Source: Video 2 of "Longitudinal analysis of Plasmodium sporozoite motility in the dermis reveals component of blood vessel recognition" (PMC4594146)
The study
The authors inject Plasmodium berghei sporozoites, the stage transmitted by mosquitoes, into the ear skin of anaesthetised mice, film them by spinning-disk intravital microscopy, and track how they move in the dermis and relative to blood vessels.

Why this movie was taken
It shows wild-type control sporozoites together with labelled vessels. The sporozoites express mCherry, displayed in green. Vascular endothelium is labelled by intravenous Alexa Fluor 647 anti-CD31, displayed in magenta; lymphatic vessels are not labelled at this time. Single field, no separate panels. Filming starts about 10 min after intradermal injection; the printed clock (min:s) runs from 00:00 to 03:58 over 131 frames, about 1.8 s apart. Each frame is a projection of 3-5 slices spanning 30-50 µm depth. No scale bar; the methods give a field of about 500 × 500 µm, so roughly 1 µm per pixel if uncropped.

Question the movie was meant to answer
How do sporozoites move in the dermis, and how does their movement relate, if at all, to the labelled blood vessels?

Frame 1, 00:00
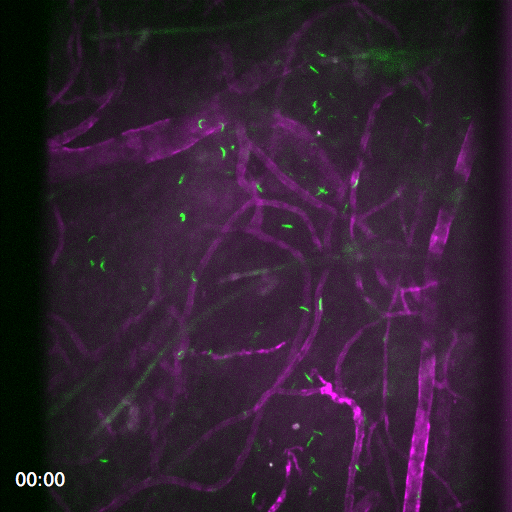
The system is mouse ear dermis about ten minutes after *Plasmodium berghei* sporozoites were deposited there. To infect the liver, a sporozoite must leave the injection site and enter a blood vessel. From other work, it does so by gliding without cilia or major shape change: actin and myosin beneath its plasma membrane pull surface adhesins such as TRAP rearward, typically driving it at 1-2 µm/s. Its rigid curvature biases its path, so sporozoites circle on flat glass but take more winding routes through collagen and cells.

Here, several dozen mCherry-expressing sporozoites lie dispersed through the tissue, many as slender crescents about 10 µm long and pointing in varied directions, with no obvious common heading. Anti-CD31 outlines a branching network of fine vessels alongside wider ones. Most parasites lie in the interstitium between vessels, but a few overlap endothelium, including curved ones at the wide vessel and one aligned with a thin vessel. Because the projection spans 30-50 µm of depth, overlap does not prove contact or entry. Compact or star-shaped signals are probably end-on or overlapping parasites; the long, hazy streaks are probably autofluorescent hairs.

One frame cannot reveal who is moving. The movie will test whether sporozoites roam freely, and whether vessels alter their speed, path or residence.

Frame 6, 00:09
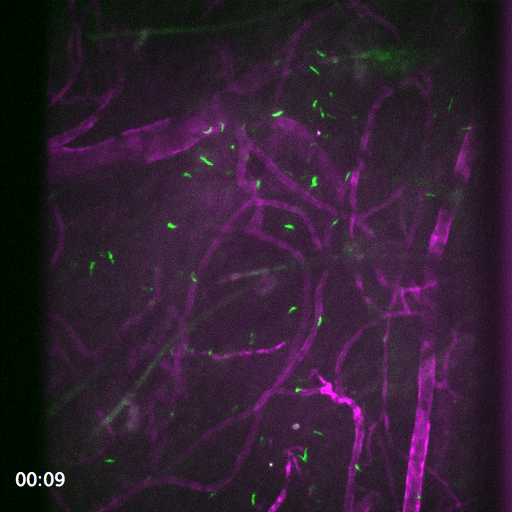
The sporozoites are actively gliding, each on its own course, and tissue drift cannot explain it: parked parasites and autofluorescent hairs hold position while their neighbours travel in different directions. The vessel image cannot serve as that check, because it is a single still repeated in every frame; it maps the endothelium but reports no vessel movement or flow. Several parasites in the interstitium advance about 10-20 µm in 9 s, assuming an uncropped field. That is roughly 1-2 µm/s, within the 1-3 µm/s reported for gliding sporozoites (PMC8033530).

Their paths bend with their bodies. One crescent below the wide vessel swings through an arc and reverses much of its heading, as expected if rigid curvature steers gliding. Others barely move, including one on a thin vessel, perhaps because adhesions have not turned over.

Responses near endothelium also differ. The parasite aligned with a thin vessel slides along it for about 15 µm, whereas one at the wide vessel turns within a small area beside a nearly stationary neighbour. Some signals appear and others fade, including a ring-shaped parasite at a vessel, probably through changes in depth; neither shows vessel entry.

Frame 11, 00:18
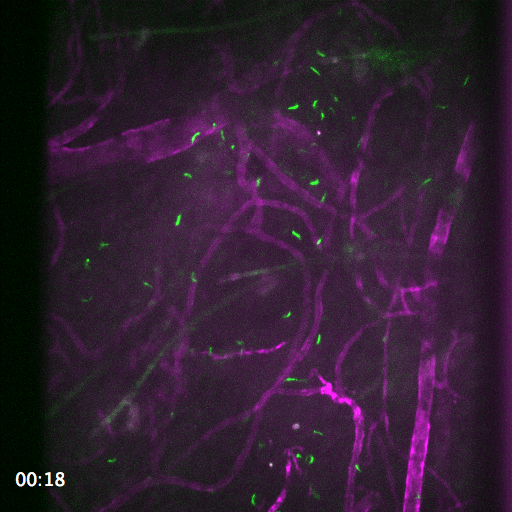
The sporozoites glide in bouts: the motor can stall, then re-engage on a new heading. An interstitial parasite left of the capillary loops hardly moves for several seconds, then bends sharply, straightens and slides away. Its neighbour inside the loop also flexes through a turn, so these bodies are curved but compliant, probably yielding to matrix as new adhesions take hold.

Vessel encounters have several outcomes. The crescent below the wide vessel covers roughly 25 µm, reaches the endothelial border and curves along it. Another comes to overlap a capillary. In contrast, one near the bright vessel node turns off its branch, and the parasite that followed a thin vessel now lies just beside it where the vessel bends. Contact, if real, therefore need not hold them.

Some parasites remain nearly still both on vessels and in open interstitium, so arrest alone does not indicate endothelial binding. No entry is evident: none is swept away along a lumen.

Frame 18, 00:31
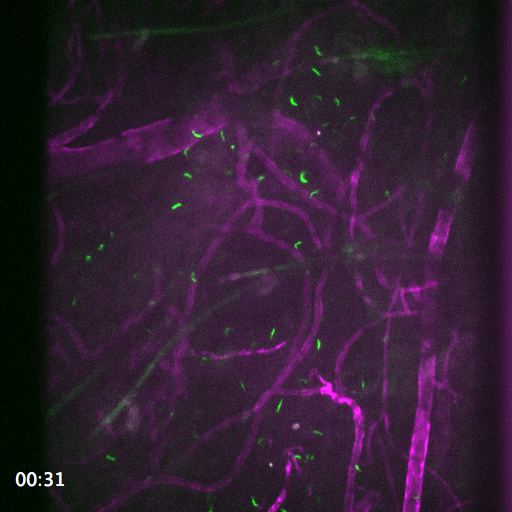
The sporozoites split their time between fast gliding and tight turning, and the wide vessel shows both at once. One parasite slides along its lower endothelial border, passes its neighbour, and emerges as a crescent just outside the wall. That is roughly 35-40 µm in 13 s, or nearly 3 µm/s, provided the two did not swap identities as they overlapped. Its neighbour barely travels and instead pivots and bends in place. The border may therefore guide gliding, either through surface adhesion or simply by channelling movement along perivascular matrix.

A vessel need not deflect a parasite, however. The one near the bright node turns sharply and then crosses the thin branch, most likely above or below it. Turning also occurs without vessels: the interstitial parasite left of the loops stalls for a few seconds, curls, then glides away at a steep angle to its old axis. Several others, on vessels and off, remain parked. One parasite over a capillary fades from view, but a change of depth explains this as well as entry.

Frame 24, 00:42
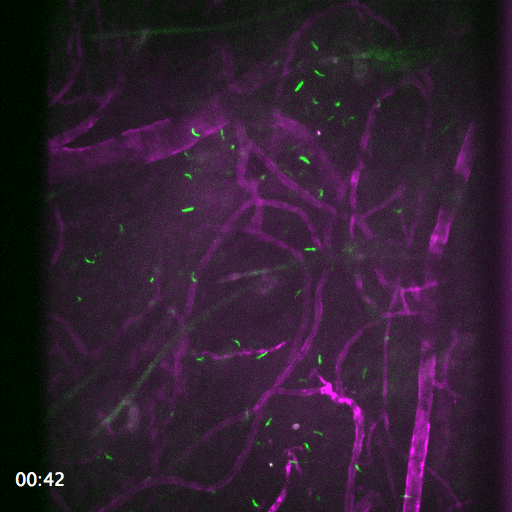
The sporozoites now show a repeated motor cycle: the body flexes sharply, straightens, then glides or nearly stalls on a new heading. The parasite below the wide vessel hooks into a tight C, springs out almost straight and creeps off in roughly the reverse direction at about 1 µm/s. The bright one near the node uncurls, advances slowly, then buckles again and swings to a new axis, far from any clear border. Probably the rear stays adhered while the front advances or meets matrix, until the adhesion lets go.

Near endothelium, behaviour remains mixed. One parasite inside the capillary loops glides about 25 µm, at 2 µm/s or faster, and comes to lie along a short bright vessel, matching its axis. Another leaves the inner capillary and lies between two branches. A faint one moves across the wide right-hand vessel at gliding pace; flowing blood would sweep it away, so it is probably above or below the lumen. The wide-vessel crescent still pivots in place.

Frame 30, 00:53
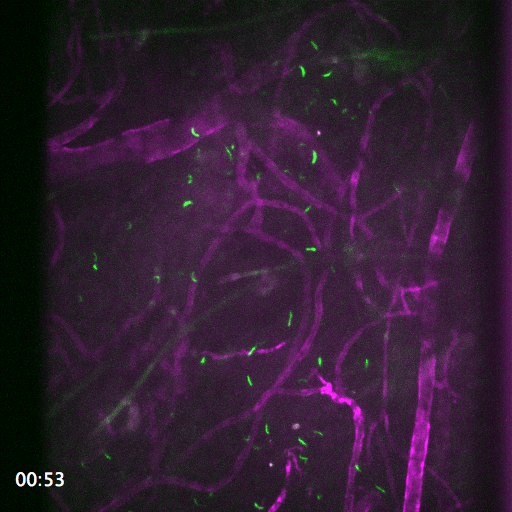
Vessel alignment turns out to be temporary: sporozoites leave endothelium as readily as they reach it. The one lying along the short bright vessel slides off into the interstitium, about 25 µm in 11 s, while a neighbour moves in and takes its place on the vessel. Another curves onto a thin vessel, crosses it obliquely without an obvious pause and reaches the next capillary at nearly 2 µm/s. It probably passes above or below, as there is no sign of transport by flow. The faint parasite over the wide right-hand vessel appears to have emerged beside it at gliding pace, supporting passage outside the lumen.

Turning still occupies other parasites. One between vessels curls into a compact ball, reopens and ends nearly perpendicular to its original axis beside a wide, faint vessel. The parasite below the large vessel stops creeping and hooks again, probably because part of its body remains adhered. The large-vessel crescent and the parasite parked near the capillary junction hardly move.

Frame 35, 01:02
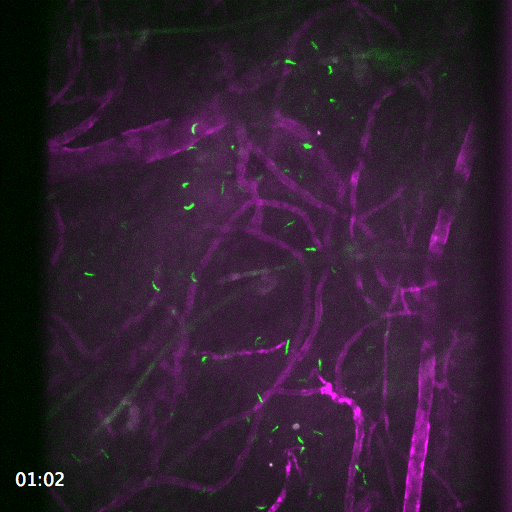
The sporozoites keep trading places at vessels, so contact looks brief and non-committal for the movers. The one that had just settled over the short bright vessel peels away and curls beside it, dimming as if changing depth. Another glides about 25 µm, near 3 µm/s, to that vessel's tip and meets it nearly crosswise. The parasite that left the same vessel earlier now reaches the next capillary, about 20 µm farther on. A fourth crosses its capillary without slowing and continues into the interstitium, again suggesting passage above or below.

Pivoting remains a separate, slow mode. The large-vessel crescent reorients almost on the spot, while the interstitial parasite below it closes into a C and reopens facing elsewhere. One over the wide, faint vessel swings about 90° in a few seconds, then stalls, probably on a persistent adhesion. Several parasites, including one near the capillary junction, stay parked. None is swept along a lumen.

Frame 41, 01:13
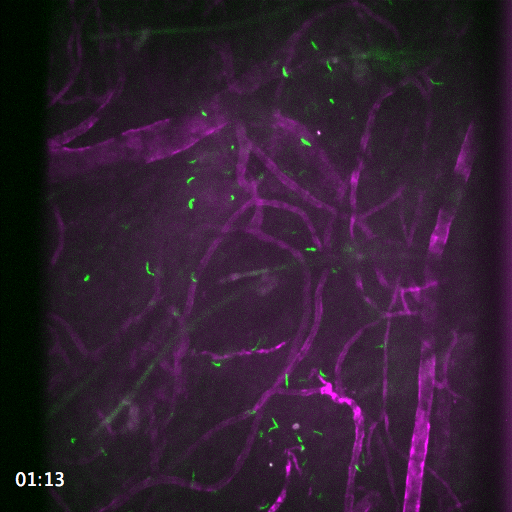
The crescent that had pivoted at the wide vessel for some 45 s, since reaching it at about 00:18, finally breaks loose after 01:04, so a long stay over endothelium is reversible and gliding can resume. It straightens, slides about 18 µm toward the upper border in roughly 7 s, then hooks and stalls there, foreshortened as if tilting in depth. Release of a lingering adhesion probably lets the motor drive it forward. Its slow, oblique path shows no sign of transport by blood flow.

Vessels still fail to hold the movers. The parasite that met the short bright vessel's tip continues about 30 µm, near 3 µm/s, onto the adjacent capillary. Another leaves its capillary just as fast and overlaps an interstitial neighbour, so the sharp V there is probably two bodies. A faint parasite brightens as it approaches the capillary junction, then halts just short of it, now compact.

The two interstitial parasites below the wide vessel keep flexing almost in place, showing that such turning does not require labelled endothelium.

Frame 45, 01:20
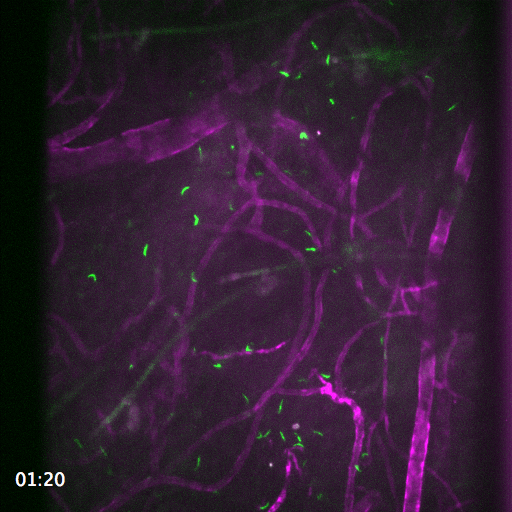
The flexing parasites in the interstitium now convert turning into travel. The lower one below the wide vessel uncurls within about 2 s, glides some 15 µm away from it, then kinks again; its neighbour swings through a C and moves off more slowly. Farther out, a hooked parasite straightens and advances a similar distance. Probably an adhesion releases and the motor runs until the body catches again.

Capillaries keep losing visitors. One parasite glides off its capillary for about 25 µm, at over 3 µm/s, and the one nearby moves off at roughly 2 µm/s. The sharp V separates into two parasites, supporting the overlap reading. Others stop or stay: the parasite that followed a thin vessel at the start, and then rested beside it, has swung round at the tip of the bright node and is stationary from about 01:17. One over the wide, faint vessel curls without advancing, and the parasite by the capillary junction stays parked while another draws near it.

The crescent that broke loose at the wide vessel dims sharply by 01:17 but is not lost: a faint trace continues and by 01:20 lies just beyond the upper border. It has most likely changed depth while gliding on, although the link through the faintest frames is uncertain.

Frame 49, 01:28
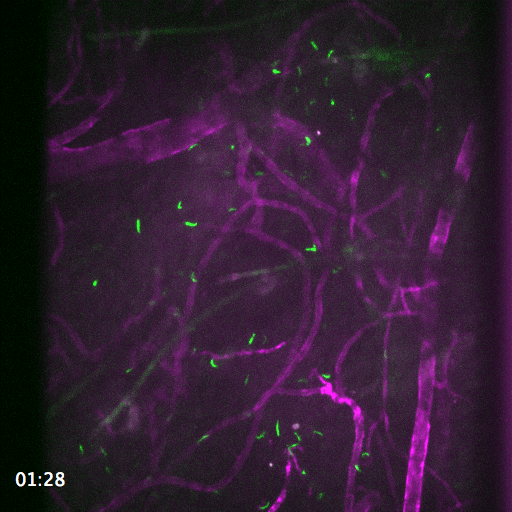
Sporozoites near endothelium are now arriving, aligning, detaching or staying put at the same time, so a vessel does not set one fixed response. At the wide vessel's lower border, a faint upright parasite lingers just outside, then brightens, bends and ends parallel to the wall. Beyond the upper border, the dim parasite that had left turns back toward the vessel. Another glides about 20 µm to a thin capillary and swings into line with it. Alignment could reflect adhesion to the vessel or guidance by perivascular matrix. Meanwhile, the compact parasite over the short bright vessel straightens and creeps off crosswise, while its neighbour only curls into a C.

Open interstitium still supports the fastest run: one parasite bends, then straightens and covers about 25 µm at roughly 3 µm/s. Another shrinks from a hook to a dot, probably tilting end-on. Below the wide vessel, one parasite travels farther away and kinks again; its companion pivots through a C. The parasite near the capillary junction stays parked as another comes to overlap it. None shows transport by blood flow.

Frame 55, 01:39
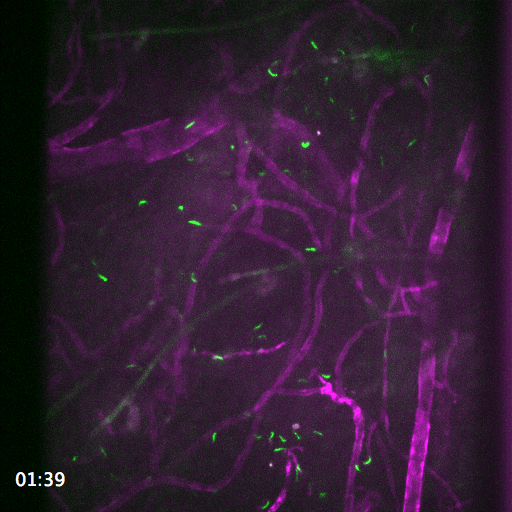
The sporozoites keep converting between alignment, curling and travel, and the wide vessel shows why fading cannot be read as entry. The dim parasite returning from beyond the upper border is almost lost at 01:31, then brightens abruptly over the vessel by 01:35 and glides toward the lower border at about 2 µm/s. It is very probably the crescent that faded at 01:17, having looped outside the vessel at another depth, rather than one that entered blood. Meanwhile, the parasite last seen parallel to the lower wall curls away into the interstitium and fades.

At the short bright vessel, the C-shaped parasite opens and settles along the endothelium, where it nearly stalls. Conversely, the one recently aligned with the thin capillary pivots off its axis, so alignment is again brief. The parked parasite at the capillary junction stays as its overlapping visitor disappears.

In open interstitium, one parasite runs about 20 µm, then hooks; its neighbours mostly flex or remain foreshortened, probably still held by adhesions.

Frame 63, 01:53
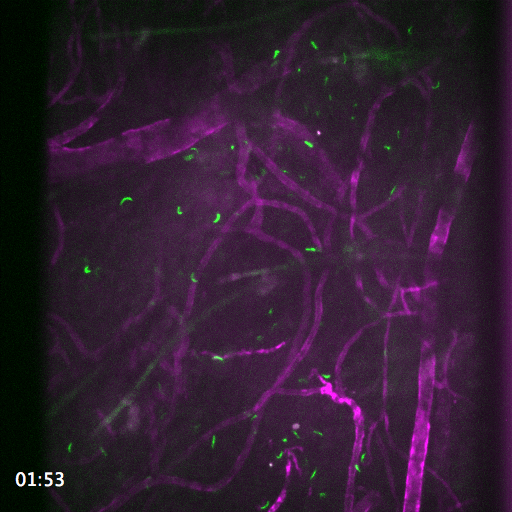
The sporozoite over the wide vessel crosses that vessel's lower border without being held there, so in projection the endothelial edge acts as neither a trap nor an obvious barrier. It bends, reorients almost perpendicular to the wall, straddles the border around 01:46, and is curled and dimmer just outside by 01:53, beside a faint parasite. Covering roughly 25 µm in 14 s, it keeps to gliding pace. It probably passes above or below the vessel; wall crossing cannot be excluded, but nothing shows it.

In the interstitium below, neighbours differ although they share much the same tissue. One closes into a C, straightens and advances about 15 µm; another turns, glides about 20 µm toward the capillary loop and hooks just short of it; the parasite between them only flexes. Local adhesion or matrix resistance probably sets these differences. The compact parasite over the wide, faint vessel opens late with little travel, while those parked on the short bright vessel and by the capillary junction stay put.

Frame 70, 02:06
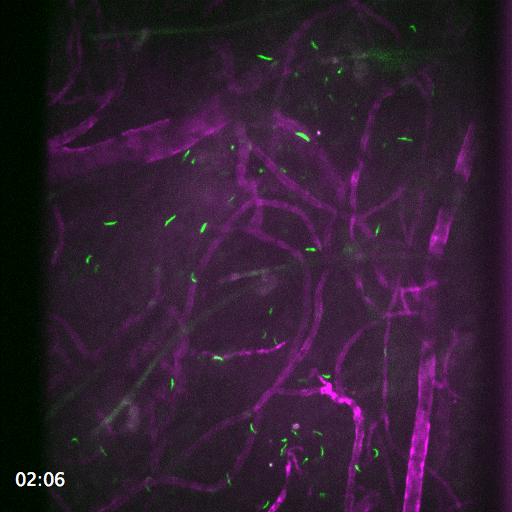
The sporozoite at the wide vessel re-engages the border and then leaves it: endothelial contact, if real, again does not commit it to entry. Curled just outside at 01:53, it opens, brightens over the lower wall by 02:01 and bends into a tight arch there for a few seconds. By 02:06 it points back into the interstitium beside its faint companion. Probably curvature and a temporary adhesion produced this U-turn, although the pair could have swapped roles while close together.

Below, the three interstitial parasites uncurl or straighten in turn and glide roughly 15-30 µm away from the wide vessel. Their similar headings may reflect shared matrix orientation or chance. Far from them, near a faint vessel, another parasite is on its second lap of one loop, about 12-15 µm across and some 40 s per lap. Such sustained circling keeps it moving with almost no net travel.

Elsewhere, one parasite leaves a thin branch and another reaches a capillary, each covering about 40 µm at near 3 µm/s. The one over the wide, faint vessel unfolds into a longer crescent lying along it, travelling little. Those on the short bright vessel and at the capillary junction remain parked.

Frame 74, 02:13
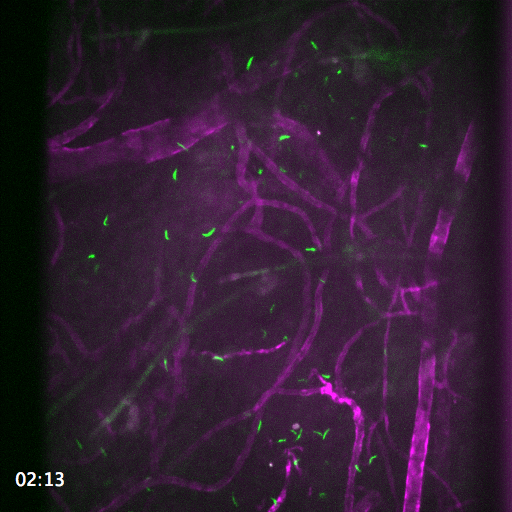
The two sporozoites at the wide vessel's lower border now part, showing that the same endothelial edge can be left by one parasite and approached by its neighbour at the same moment. The one that made the U-turn glides about 20 µm into the interstitium, slowing at the end. Its faint companion stretches out, moves toward the vessel and by 02:12 straddles the wall almost crosswise. It may be crossing the wall or passing above or below it; no lumen transport is seen.

Prolonged arrest is again reversible: the parasite long held over the wide, faint vessel glides nearly 20 µm toward its edge at about 2.5 µm/s, probably after an adhesion released.

The three interstitial parasites below stop travelling together. One slows and swings upright, one hooks almost in place, and the third folds into a C and reopens facing the capillary. This weakens the idea that shared matrix orientation set their headings. The parasites on the short bright vessel and at the capillary junction stay parked.

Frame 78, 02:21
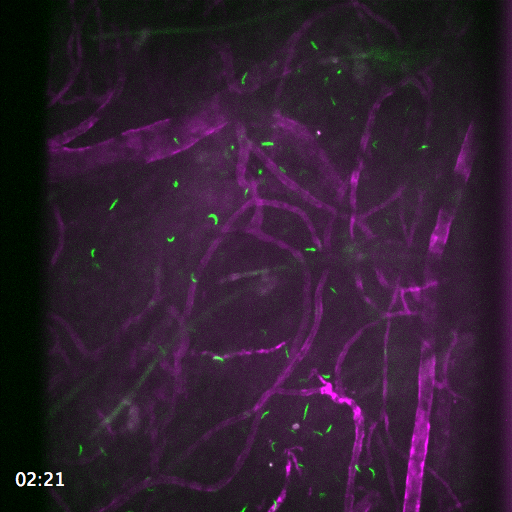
The sporozoite at the wide vessel completes its passage across the lower border: the body that straddled the wall now lies entirely over the vessel. It has advanced only about 8 µm in 8 s, shortening and dimming, probably as it tilts or changes depth. Such slow progress could mean squeezing through endothelium, but passage above or below remains equally possible; blood flow has not carried it off. Its former companion slows outside the wall and becomes compact.

A capillary draws a different response. One interstitial parasite glides along its outer side, then arches sharply within about 2 s without crossing, while a faint parasite comes into view at the nearby node, turns and stalls along the endothelium. Conversely, the one released from the wide, faint vessel keeps gliding and leaves it behind, so that release was lasting.

In the interstitium, one parasite straightens and runs nearly 20 µm as its neighbour folds into a U, almost in place. The parasites on the short bright vessel and at the capillary junction remain parked.

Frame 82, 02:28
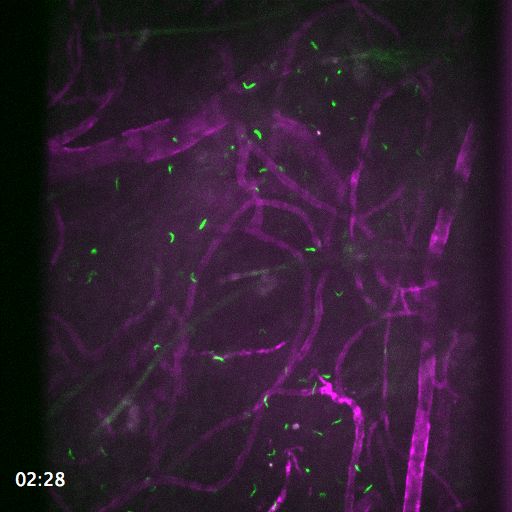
The sporozoite that arched at the outer side of the capillary now resolves its turn as a retreat: it straightens, backs about 10 µm into the interstitium within roughly 4 s, then stalls. Probably one end let go while bending stress redirected the body, so here the capillary edge was approached and left without crossing.

The wide vessel shows the opposite. The compact parasite outside its lower wall opens and glides about 15 µm back toward it, then shortens and nearly stops just short of the wall, while another interstitial parasite curves onto a similar heading. The parasite already over the vessel barely moves for 7 s, so it is not drifting freely in flowing blood; it may be outside the lumen or firmly adhered.

Near the bright junction, one parasite glides about 20-25 µm to lie across the adjoining branch, slowing on arrival. Meanwhile, others pivot: the bright one near the node swings nearly 90°, then curls. Those on the short bright vessel and at the capillary junction remain parked.

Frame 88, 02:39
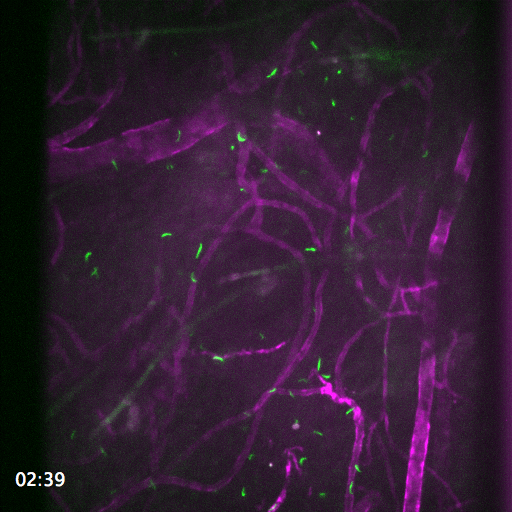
The sporozoites keep cycling between stalling, bending and gliding. The one that had backed away from the capillary shows that its stall was only a pause: it sits still until about 02:32, swings upright, then glides roughly 20-25 µm in 7 s, over 3 µm/s, down the capillary's outer side. The earlier retreat was therefore a brief reorientation, and the border may guide this parasite without its crossing. Its interstitial neighbour pivots and barely travels.

At the bright node, the curled parasite reopens, slides across the adjoining branch by 02:35, pauses about 2 s, then hooks there. The V-shaped one above it straightens and glides off steadily at about 2 µm/s.

The parasite over the wide vessel stays compact for 9 s, then unfolds almost in place, probably against a persistent adhesion; flow still does not carry it. Outside that wall, one parasite curls and fades as another arrives. The one lying across the branch near the bright junction leaves it, while another reaches the adjoining vessel. The two long-parked parasites remain still.

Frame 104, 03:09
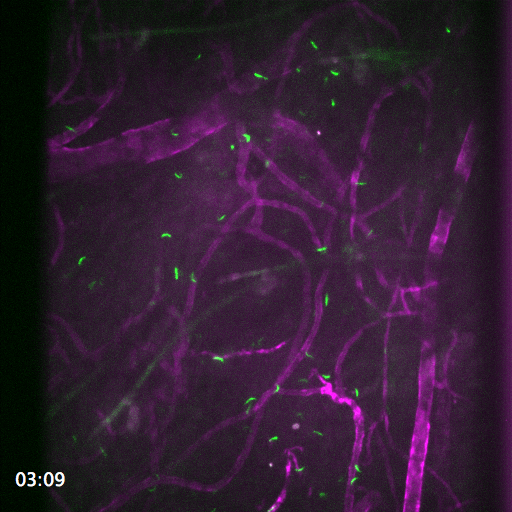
The sporozoite outside the wide vessel's lower wall now crosses the whole vessel in projection. It advances only about 1 µm/s over the endothelium, then speeds up after 02:59 and reaches the branch above by 03:09. Flowing blood would have carried it off, so it most likely passed over or under the lumen. The parasite already over this vessel merely curls and pivots for 30 s.

A capillary supports steadier travel: the parasite that had just left the branch at the bright junction glides roughly 60 µm beside it at about 2 µm/s with only gentle bends. Surface adhesion or aligned perivascular matrix could guide it. By contrast, the one that ran down the loop's outer side slows, hooks and edges away.

At the bright node, one parasite pivots and recovers its arched posture after about 18 s, possibly circling or rocking. A crescent in open interstitium stays parked throughout, like the one on the short bright vessel, while another, long still where the looped capillaries converge, shifts about 10 µm after 03:03. Arrest is thus neither vessel-specific nor permanent.

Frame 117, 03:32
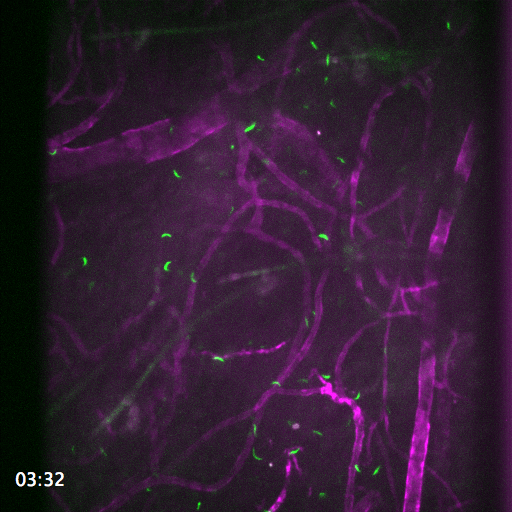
The sporozoites show that curvature-driven circling can also occur beside a vessel. Next to the looped capillary, one glides a short way, bends over, comes back down and hooks upward again, closing a loop roughly 12-15 µm across in about 20 s before shrinking to a dim spot, probably as it tilts or changes depth. It keeps moving throughout, so poor displacement need not mean arrest.

Another parasite crosses a capillary crosswise without pausing, covering about 25 µm in 12 s, then slows and arches back near the wide, faint vessel. The parasite that crossed the large vessel probably swings round and returns from the branch to that vessel's edge, while the one over the large vessel only pivots.

Along the bright vessel, one of two neighbouring parasites detaches after 03:21 and leaves at about 2 µm/s as the other stays put, so shared surroundings do not fix residence; adhesion state probably does. The bright parasite at the node uncurls, pivots and slowly starts outward. The one where the looped capillaries converge creeps another 12 µm. None is swept away by flow.

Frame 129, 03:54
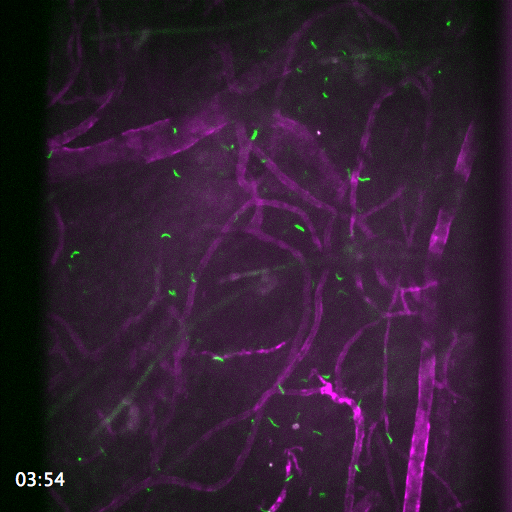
The sporozoite that sat for minutes where the looped capillaries converge now leaves, so long residence at a vessel was a pause rather than commitment to entry. It stays bent until about 03:43, straightens, then glides some 20 µm off the capillary into the loop's interior at nearly 2 µm/s, probably after its last firm adhesions let go.

At the branch beside the wide vessel, a bright parasite dims by 03:36 and shrinks to a compact spot a short way outward, then turns back, lengthens and brightens by 03:51. It stays visible throughout, so this is one parasite that tilted or changed depth, which again warns against reading fading as entry.

Others now meet endothelium: one glides in from the interstitium and reaches a capillary crosswise by 03:54, while another creeps about 25 µm along the lower bright vessel at only 1 µm/s. Parasites on the short bright vessel and in open interstitium remain parked.

Over nearly four minutes, vessels have been followed, crossed, occupied and abandoned, without one demonstrable entry.

